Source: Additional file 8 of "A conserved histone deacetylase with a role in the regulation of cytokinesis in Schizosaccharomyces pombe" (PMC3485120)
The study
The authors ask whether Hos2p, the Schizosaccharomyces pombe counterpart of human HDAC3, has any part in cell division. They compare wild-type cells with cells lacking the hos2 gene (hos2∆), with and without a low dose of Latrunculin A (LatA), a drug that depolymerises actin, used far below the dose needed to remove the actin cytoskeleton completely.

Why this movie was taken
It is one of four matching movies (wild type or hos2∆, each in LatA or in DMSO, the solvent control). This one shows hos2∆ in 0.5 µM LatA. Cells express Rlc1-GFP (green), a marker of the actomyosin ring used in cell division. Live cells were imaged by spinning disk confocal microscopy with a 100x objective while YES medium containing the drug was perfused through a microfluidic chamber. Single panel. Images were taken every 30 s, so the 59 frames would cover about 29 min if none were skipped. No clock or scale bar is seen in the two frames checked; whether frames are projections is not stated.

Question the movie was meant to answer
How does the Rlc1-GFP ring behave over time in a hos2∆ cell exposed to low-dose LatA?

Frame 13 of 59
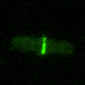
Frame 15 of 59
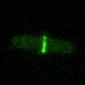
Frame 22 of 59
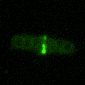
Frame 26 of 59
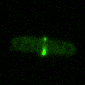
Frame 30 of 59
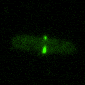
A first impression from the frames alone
Myosin clears as a one-sided retreating front, with the gap opening off-centre. Frames: the gap opens between a small fixed edge spot and the main mass. The inner end of the main mass then withdraws toward the opposite edge over about 9 nominal min, with pauses near frames 29-30. Geometry: moving a focal plane into a uniformly loaded ring seen edge-on should open the bar symmetrically from its centre, leaving two equal spots. This gap starts near one edge and grows one way. Inference: either one broken end is disassembling or being reeled in, or a strongly uneven ring is being re-sectioned. The notes cite the asymmetry but not this symmetry test, which separates pure focus drift from real loss or uneven loading. Fragmentation itself may be the expected phenotype. The single-ended retreat is the less expected part.

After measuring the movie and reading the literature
Drug-weakened division ring empties from one side
In the one drug-treated yeast cell shown that lacks the Hos2 enzyme, the visible myosin bar of the division ring shortens toward one edge of the cell instead of opening from its middle; a broken ring gathering into a clump and losing myosin is the likeliest cause, but a focus shift or rolling of the cell is not ruled out.

Fission yeast divides with a myosin ring that looks like a bar from the side or, in a section through the cell middle, like two spots. In this one hos2∆ cell in low LatA the bar becomes two unequal spots without the ring narrowing. The decisive tests (end-on stacks, unclipped intensities, an actin marker, further cells) cannot be made from these files, so the cause stays inferred.

The observation holds in 1 of 1 cell. The weakest point lies 0.19-0.38 of the way from the weak edge in frames 1-31, and the gap grows toward the dense edge. The dense segment shortens by a fit from about 12 to 6 px between frames 19 and 34 (r=-0.97), though onset and smoothness depend on the threshold. A bead moves from mid-bar to join the dense edge, with one backward step at frame 20, and light beside the edge spot rises from 31 to 55 before falling to 10. The 'pause' near frames 29-30 is largely whole-cell movement.

The symmetry test is weaker than claimed. The hos2∆ DMSO ring has its gap centred at 0.48-0.54, but a simulated graded ring swept in focus also opens on one side, and this ring is uneven from the start. Focus probably does change: the outline widens as the bar is lost, length and area correlate at -0.73, and the segment lengthens slightly at frames 47-48 when the outline narrows.

Against focus as the whole story, in 5 of 5 late frames with an early-sized outline the bar does not return; mid-ring signal is 52-72 against 127. Two of the five (36, 37) have a blurred weak spot and are imperfect matches. Short-term changes show no negative coupling. I put a broken or very uneven ring that clumps and loses myosin at about 50%, a focus sweep of an uneven ring at 30%, and rolling, untested, at 12%.

None of 3 control movies shows a one-sided retreat; no second hos2∆+LatA movie was supplied, so no claim is made for the genotype or drug.

The paper reports fragmentation in 8 of 8 cells, without direction, and its Fig. 2 appears to show this cell with an arrow at the gap. The nearest result is Rlc1 clustering in LatA-treated S. japonicus and breakage in ghosts; cut S. pombe rings recoil within tens of seconds and mostly heal. What is left as new is a slow, unhealed, one-ended course in one cell.

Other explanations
(1) Focal plane moving from near the cap to the midplane of an intact but uneven ring: ~30%. For: flank width 14.2 to 16.3 px and area 934 to 1067 between frames 11-19 and 32-35; correlation -0.73; graded-ring model; small re-extension at frames 47-48; two edge spots are also how intact control rings look. Against: the bar does not return in 5 of 5 narrow late frames; two peaks that merge are not expected from a smooth ring. Outline width cannot tell above from below the midplane. (2) Rolling of the cell carrying an incomplete bright arc to the side: ~12%. Not tested in the pixels. In the model a 0-90 degree roll moves the inner end only from 3.0 to 6.25 px, but it would explain the bead moving to the edge. (3) Loss by one-ended depolymerisation without movement: ~7%. The bead and the rise of edge light argue against it; final net loss argues for a contribution. (4) Bleaching or display alone: ~1%. Cytoplasm falls 45 to 38 while the mid-ring falls to about 40%.

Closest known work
Nearest: PMC5584170 (opened): S. japonicus Rlc1-GFP reorganises into clusters in cells given 100 uM LatA, and 38.6% of rings in cell ghosts cluster and break during contraction. Same: myosin clumping, and breakage, when actin supply is limited. Differs: species, dose, several clusters rather than one retreating end. PMC10047812 (opened): laser-cut S. pombe rings recoil 0.45 um with a 24 s time constant, and 89% heal; faster and repaired. PMC4932180 (opened): Rlc1 clusters move in S. pombe rings and stop in 10 uM LatA; a severed, detached portion is noted in one movie. PMC11433389 (opened): ain1∆ rings with large gaps and clumps. PMC7511234 (opened): LatA and ring integrity; no end tracking in passages read. PMC3275627 and PMC5068959, opened: related LatA-sensitive mutants, septum scoring. Left as new: only the slow one-ended course, in one cell.

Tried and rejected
Thought at first that the hos2∆ DMSO ring filled its gap from one side; gap centres of 0.48-0.54 in 21 of 21 frames (1-21) rejected that, though that ring is also constricting, so it is not a pure focus sweep, and gap centre was measured in only 1 of 3 controls. Looked for negative short-term coupling of length and area as a focus sign: none; a few high-pass correlations were significant but positive. Simple reeling-in with conserved myosin: light beside the spot rises then falls far below its start, so conservation fails over the whole movie; clipping prevents a mass balance. A simple optical model showed that asymmetry alone cannot exclude focus.

